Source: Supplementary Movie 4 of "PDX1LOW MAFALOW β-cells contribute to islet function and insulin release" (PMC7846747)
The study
The authors alter the balance between beta-cells with low and high levels of the transcription factors PDX1 and MAFA in mouse and human islets, and test how this affects calcium signals, metabolism and insulin release. They also ask whether calcium signalling itself affects these levels.

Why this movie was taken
It tests a chemogenetic tool. The islets are isolated from Ins1Cre;hM4Di+/- mice, whose beta-cells carry hM4Di, a Gi-coupled designer receptor; islets without the receptor are the control, in another movie. The islets are in 11 mM glucose and are filmed before and after adding the hM4Di agonist J60 (1 µM); KCl, a depolarizing stimulus, is added at the end. Single greyscale panel, brighter meaning more signal from a calcium indicator (probably the dye Fluo8, but not named for this movie). Playback is 30 frames per second; the real frame interval, the times of addition and the scale are not given, and no clock or labels are visible in the first and last frames.

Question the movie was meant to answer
How does the calcium signal of hM4Di-expressing islets behave over the recording, before and after each addition?

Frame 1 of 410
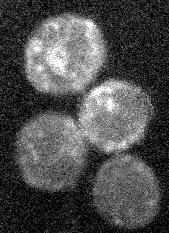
Four isolated mouse islets lie side by side, each a ball of hundreds or more endocrine cells, mostly beta-cells. In beta-cells, glucose metabolism raises ATP, which closes K-ATP channels; the membrane depolarizes, voltage-gated calcium channels open, and the calcium that enters triggers insulin release. Gap junctions couple neighbouring beta-cells, so at 11 mM glucose mouse islets usually show calcium oscillations that spread across the whole islet, while separate islets keep their own rhythm. The hM4Di receptor gives these beta-cells a Gi brake: once J60 binds, Gi should lower cAMP and hyperpolarize the cell, which would suppress the calcium signal. In other work on islets, Gi/o receptors, including this designer receptor, act mainly by stimulating the sodium-potassium pump, while a potassium-channel route has not been reproducibly found (PMC9617941). KCl depolarizes the membrane directly, so it tests whether the cells can still admit calcium.

At the start, presumably before J60, the islets differ: the uppermost is brightest, with intense clusters of cells in its interior and at its edge, its neighbour is bright along the rim and in one inner patch, and the other two are dimmer and more even. They may be caught at different phases of activity, but uneven indicator loading, which often favours outer cells, could give the same pattern. A single frame cannot show whether any islet is oscillating.

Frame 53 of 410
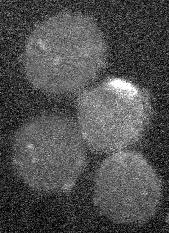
The islets are active, each firing calcium transients largely on its own schedule. The bright state of the uppermost islet and its neighbour decays, with one inner cluster of the uppermost islet fading last. The lowest islet then lights, strongest at one edge but reaching nearly all of it at its peaks (frames 17–25). The uppermost fires again in three quick pulses (24–29), and the lower-left follows along its rim and lower part (29–36) while the middle islet's interior pulses. After a quiet moment, most of the middle islet fires between one frame and the next (48), and cells at its upper edge stay bright after the interior has recovered. So the early brightness was mostly calcium rather than uneven loading: it subsided, and the uppermost islet's second burst was strongest on the opposite side.

Probably coupled beta-cells depolarize and admit calcium together, then repolarize while pumps clear it. Quick pulses riding on a slower rise match the compound oscillations known from mouse islets (PMC8021717). The middle islet's bright upper edge is the slow-recovering remainder of an islet-wide burst, not a wave setting out from there. The quiet intervals look like troughs between bursts, since firing resumes, so there is no sign yet of sustained Gi suppression.

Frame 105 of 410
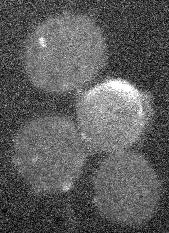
The beta-cells still fire and recover in cycles, and bursts now often fill an islet. At frame 57 the middle and lowest islets fire almost throughout in the same frame, and the lowest recovers within about a frame. After a quiet spell all four join one round: the middle islet first (74), then the lowest (77), then the uppermost and lower-left (79), the lower-left first along the rim facing its neighbours. The uppermost peaks last, over essentially its whole area (87), as the middle and lowest subside. Only the middle islet fires again by the end (99 and 101). Separate islets share no gap junctions, so the overlap is either chance or a response to a shared change in the bath; the staggered onsets and decays fit independent rhythms.

In each middle-islet burst the upper edge and interior rise in the same frame, but the upper edge recovers more slowly and so stays bright alone. That region probably repolarizes later or clears calcium more slowly; nothing shows it starting the burst. A small cluster in the uppermost islet stays bright while its neighbours rest, so it may be weakly coupled beta-cells or another endocrine type. Recovery and renewed firing still argue against sustained Gi suppression.

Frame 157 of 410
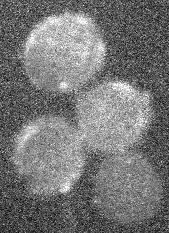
The beta-cells keep cycling, and the middle islet now speeds up into a train of islet-wide bursts. It fires nine times (frames 108 to 155), three to seven frames apart for much of the stretch, each burst covering most of the imaged islet within a single frame. Upper rim and interior rise together each time, and the rim then decays more slowly, so these frames show tight coupling but do not show where a burst begins; any wave crosses the islet faster than one frame. Quick bursts riding on a raised level fit the fast component of beta-cell oscillations, which reflects electrical bursting (PMC8021717).

The uppermost and lower-left islets light up together twice (118–126 and 145–156), with a quiet interval between. They share no gap junctions, so similar periods could explain this. The lower-left islet lights the same outer rim both times, which suggests a fixed strongly responding region. The lowest islet has one clear episode (137–141).

The small bright cluster in the uppermost islet stays lit through its neighbours' cycles, then fades, so it was probably prolonged calcium elevation rather than trapped dye. Strong renewed bursts still show no lasting Gi suppression; whether J60 is present is unknown.

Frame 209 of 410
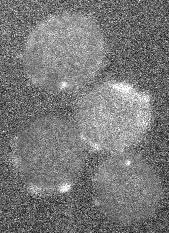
The beta-cells' activity becomes uneven: the lower-left and lowest islets weaken, while the middle and uppermost islets still fire across most of their area. The middle islet gives about six islet-wide bursts (frames 160, 167, 172, 187, 192, 198), with smaller ones between, relaxing each time to a raised upper rim. The uppermost islet fires strongly at 171 and 203, each a one-frame surge over about nine-tenths of the islet that fades over the next few frames, with partial rises between. The lower-left islet fires over roughly two-thirds of its area at 181 and 187, and the lowest manages only weak, partial rises (166 and 182). Such brief surges fit a short electrical burst shared through gap junctions.

Between bursts, small groups stay bright: one at the uppermost islet's lower edge, several along the lower-left islet's lower rim, and a spot in the lowest islet. That spot rose with its islet's earlier bursts, so it is probably beta-cells that have stopped recovering. The lower-rim groups have brightened steadily rather than in bursts; alpha- or delta-cells, damaged cells, or rescaling of a constant signal would all fit.

The weaker lower-left and lowest islets could be early Gi suppression or longer troughs, but coupling and excitability clearly survive in the other two.

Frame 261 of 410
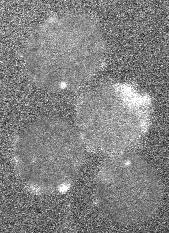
Islet-wide calcium bursts stop during this stretch, within about twenty frames of one another. The uppermost islet fires over most of its area at 210 and less at 217, then only weakly; the middle islet gives its last burst seen here across most of its area at 213; the lower-left lights about half its area, mainly its rim, at 228–229, then falls quiet. The lowest islet is silent throughout. The remaining frames are already longer than the middle islet's recent intervals and the uppermost's, though not longer than the lower-left's usual gap. A near-shared stop in separate islets points to something in the bath, so J60 is probably present: Gi signalling would hold the beta-cells below the threshold for calcium entry, although run-down could contribute.

The middle islet's upper rim behaves differently. From about 226 it rises and stays high instead of recovering, with only a small rise in the interior. Rim and interior, which fired together until now, have uncoupled, probably because the interior is less excitable. Rim cells may carry less receptor or be more excitable.

The small bright groups in the other islets hold steady. Cells without hM4Di would fit, but so would damaged cells with persistently high calcium.

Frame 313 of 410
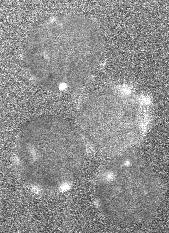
The islets remain without bursts, and the middle islet's upper rim now quietens as well. The rim loses much of its high calcium early in this stretch, so part of its brightness was a prolonged burst. The outer flank stays raised, and patches of the upper rim slowly brighten again toward the end, yet neither recruits the interior.

None of the four islets fires an islet-wide burst. The group at the uppermost islet's lower edge climbs steadily until about frame 300 and then holds, although it had earlier risen and fallen with its islet. A small group near the lowest islet's border with its neighbours begins a similar slow climb, and a cluster inside the lower-left islet appears last, both without spreading. Gi signalling would leave most beta-cells too hyperpolarized to follow an active neighbour, with gap junctions letting silent cells drain current from active ones. The climbing groups could be poorly coupled cells, or injured cells gaining calcium. Run-down or bleaching could also dim the islets, but renewed local rises show that some cells still report calcium.

The older bright groups on the lower-left islet's lower rim persist. Nothing resembles a KCl response yet.

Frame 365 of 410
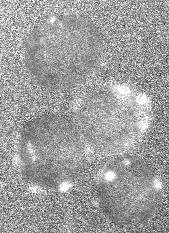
The beta-cells remain locally active without regaining islet-wide bursts. The middle islet's upper rim dims early, then brightens again, briefly reaching slightly inward before settling back to the upper rim and outer flank. So some of these rim cells can still raise calcium repeatedly, but they cannot recruit most of the interior. That fits Gi signalling keeping the coupled interior below threshold, although run-down could also weaken its response.

In the lowest islet, the group near its neighbours stays bright, and another at the opposite edge rises late. They probably act independently, since the tissue between them shows no clear wave.

The bright group at the uppermost islet's lower edge, lit for several stretches, vanishes within about six frames (349–355) after holding steady. Its calcium may have fallen at last, but dye loss from a ruptured cell or displacement of a loose cell would look the same; the slow climb to a plateau before the abrupt loss makes injury plausible. No simultaneous rise across the islets suggests KCl yet.

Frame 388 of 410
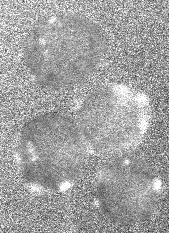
The islets stay in the same damped state: a few local groups hold high calcium while most beta-cells remain quiet, and none of the four islets fires a coordinated burst. The middle islet's upper rim and outer flank stay raised throughout without recruiting the interior, so the weakened spread persists. This still fits Gi signalling holding coupled cells below threshold, with run-down not excluded.

The clearest change is in the lowest islet. The group near its neighbours keeps a steady plateau, dims, and is then lost within a few frames, while the group at the opposite edge strengthens. Their opposite courses support independent behaviour. The first group both switched on and switched off during the recording, which fits a long calcium plateau ending in repolarization, but a damaged cell that overloads with calcium and then ruptures would look similar.

With few frames left, no shared rise marks KCl, so the cells' capacity to admit calcium islet-wide remains untested.

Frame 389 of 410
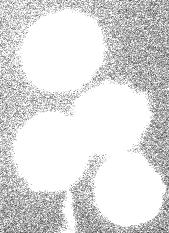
All four islets switch to high calcium together between two consecutive frames, which is what KCl should produce. Raising external potassium shifts the potassium equilibrium potential, so Gi-driven hyperpolarization can no longer hold beta-cells below threshold; voltage-gated calcium channels open everywhere at once. Interiors that were quiet a frame earlier now saturate, in separate islets at the same moment, so cells probably respond directly to the bath. Within one islet a fast wave would be missed, since earlier islet-wide bursts also filled an islet within a frame.

The cells therefore kept enough indicator and calcium-channel function to respond, so bleaching or loss of channels cannot fully explain the earlier quiet. A block upstream of calcium entry fits better, either Gi signalling or metabolic run-down.

The exceptions are informative: the patches along the lower-left islet's lower rim and the middle islet's outer flank, bright beforehand, rise no more than the background does. They are probably not healthy excitable cells held at high calcium, but damaged or dye-retaining ones, or cells already at the indicator's limit.

A strand leaving the lower-left islet, faint until now, stands out about four times more strongly. It may be attached excitable tissue. The background also steps up by about 15%, so scattered light or a recording change contributes. Saturation hides response size and differences between cells.

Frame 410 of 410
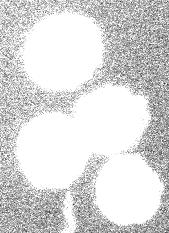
All four islets hold high calcium to the end, with no return to cycling or quiet troughs. Sustained depolarization by KCl would do this, because beta-cells cannot repolarize while external potassium stays high, so calcium keeps entering as fast as pumps clear it. The saturated area shrinks by about 15% within the first three frames, then slowly regains more than half of that, and the strand dims and recovers in parallel. The early shrinkage suggests a peak relaxing to a plateau, probably as calcium channels partly inactivate and clearance catches up; the later regrowth accompanies a rising background, so it need not be calcium. The bright patches on the lower-left islet's lower rim and the middle islet's outer flank end about as bright as before KCl or slightly dimmer, which weakens the idea that they were excitable cells.

Over the whole recording, the islets go from mostly independent, often islet-wide bursts to sparse local activity, then to a shared KCl response. This fits Gi signalling suppressing glucose-driven excitation while leaving calcium entry available. In the receptor-free control movie, all four islets measured still fire over half or more of their area after the frame at which these fell silent, which supports hM4Di as the cause. The control also quietens before KCl, so run-down probably deepens the late silence.

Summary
Beta-cells turn glucose metabolism into calcium entry: ATP closes K-ATP channels, the membrane depolarizes and voltage-gated calcium channels open. Gap junctions spread this activity within an islet. From frame 1 to about 157, four islets fire and recover repeatedly, mostly on independent schedules, often across most of an islet within one frame. From about 127 the middle islet fires a rapid train; its upper rim and interior rise together, and the rim recovers last. Between about 157 and 209 the lower-left and lowest islets weaken while the middle and uppermost still burst. The last bursts over half or more of an islet come at 213 (middle), 217 (uppermost) and 229 (lower-left); the lowest had stopped earlier. Until 388, activity is confined to the middle islet's upper rim and small groups elsewhere. This fits Gi signalling through hM4Di holding most beta-cells below threshold. At 389 all islets switch together to high calcium, as expected if KCl depolarizes every cell directly, and they stay high to frame 410.

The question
The movie answers this largely. It shows repeated islet-wide bursts to about frame 229, a near-shared stop at 213–229 in the three islets still bursting, then about 160 frames without an islet-wide burst, and a sustained KCl response from 389. In the receptor-free control movie, all four measured islets fire over half or more of their area between about 230 and 310, after the hM4Di islets had fallen silent, which favours hM4Di over simple run-down. Two cautions remain: control islets also pause for long spells (one for about 180 frames before firing again), and they too show only weaker, mostly regional activity from about 310 to KCl. The start of J60 is unmarked, so its link to the stop is inference. Background rises from about 30 to 160 grey levels before KCl, noise grows and quiet islets end darker than their surroundings (388), suggesting rescaling or bleach correction, so baseline level and KCl amplitude cannot be measured.

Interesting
First, the middle islet's upper rim recovers slowly after each burst and stays high from about frame 226, after the interior has stopped (48, 213, 240, 388). It does not lead the bursts at this frame rate. It could hold cells with little hM4Di or slower calcium clearance. The persistence is clear, its cause uncertain. Staining the same islet for hM4Di, PDX1 and MAFA, with faster imaging, would test this.

Second, the small bright groups differ. Patches on the lower-left islet's lower rim and the middle islet's outer flank brighten steadily and do not rise with KCl beyond the background (388–410), which argues against healthy alpha-, delta- or beta-cells. Two other groups, at the uppermost islet's lower edge and in the lowest islet near its neighbours, climb over 35–45 frames, hold for about 50, then vanish in 6–8 (349–355 and 379–386). That shared course resembles calcium overload ending in dye loss, though it is not proof. A death dye and hormone staining would test both.

Third, a strand leaving the lower-left islet, barely visible earlier, brightens about fourfold over its surroundings with KCl (389–410). It might be attached nerve or other excitable tissue, but scattered light or a display effect is possible; my confidence is low. Staining for neuronal, vascular and ductal markers, and unsaturated imaging with calcium channels blocked, would test it.

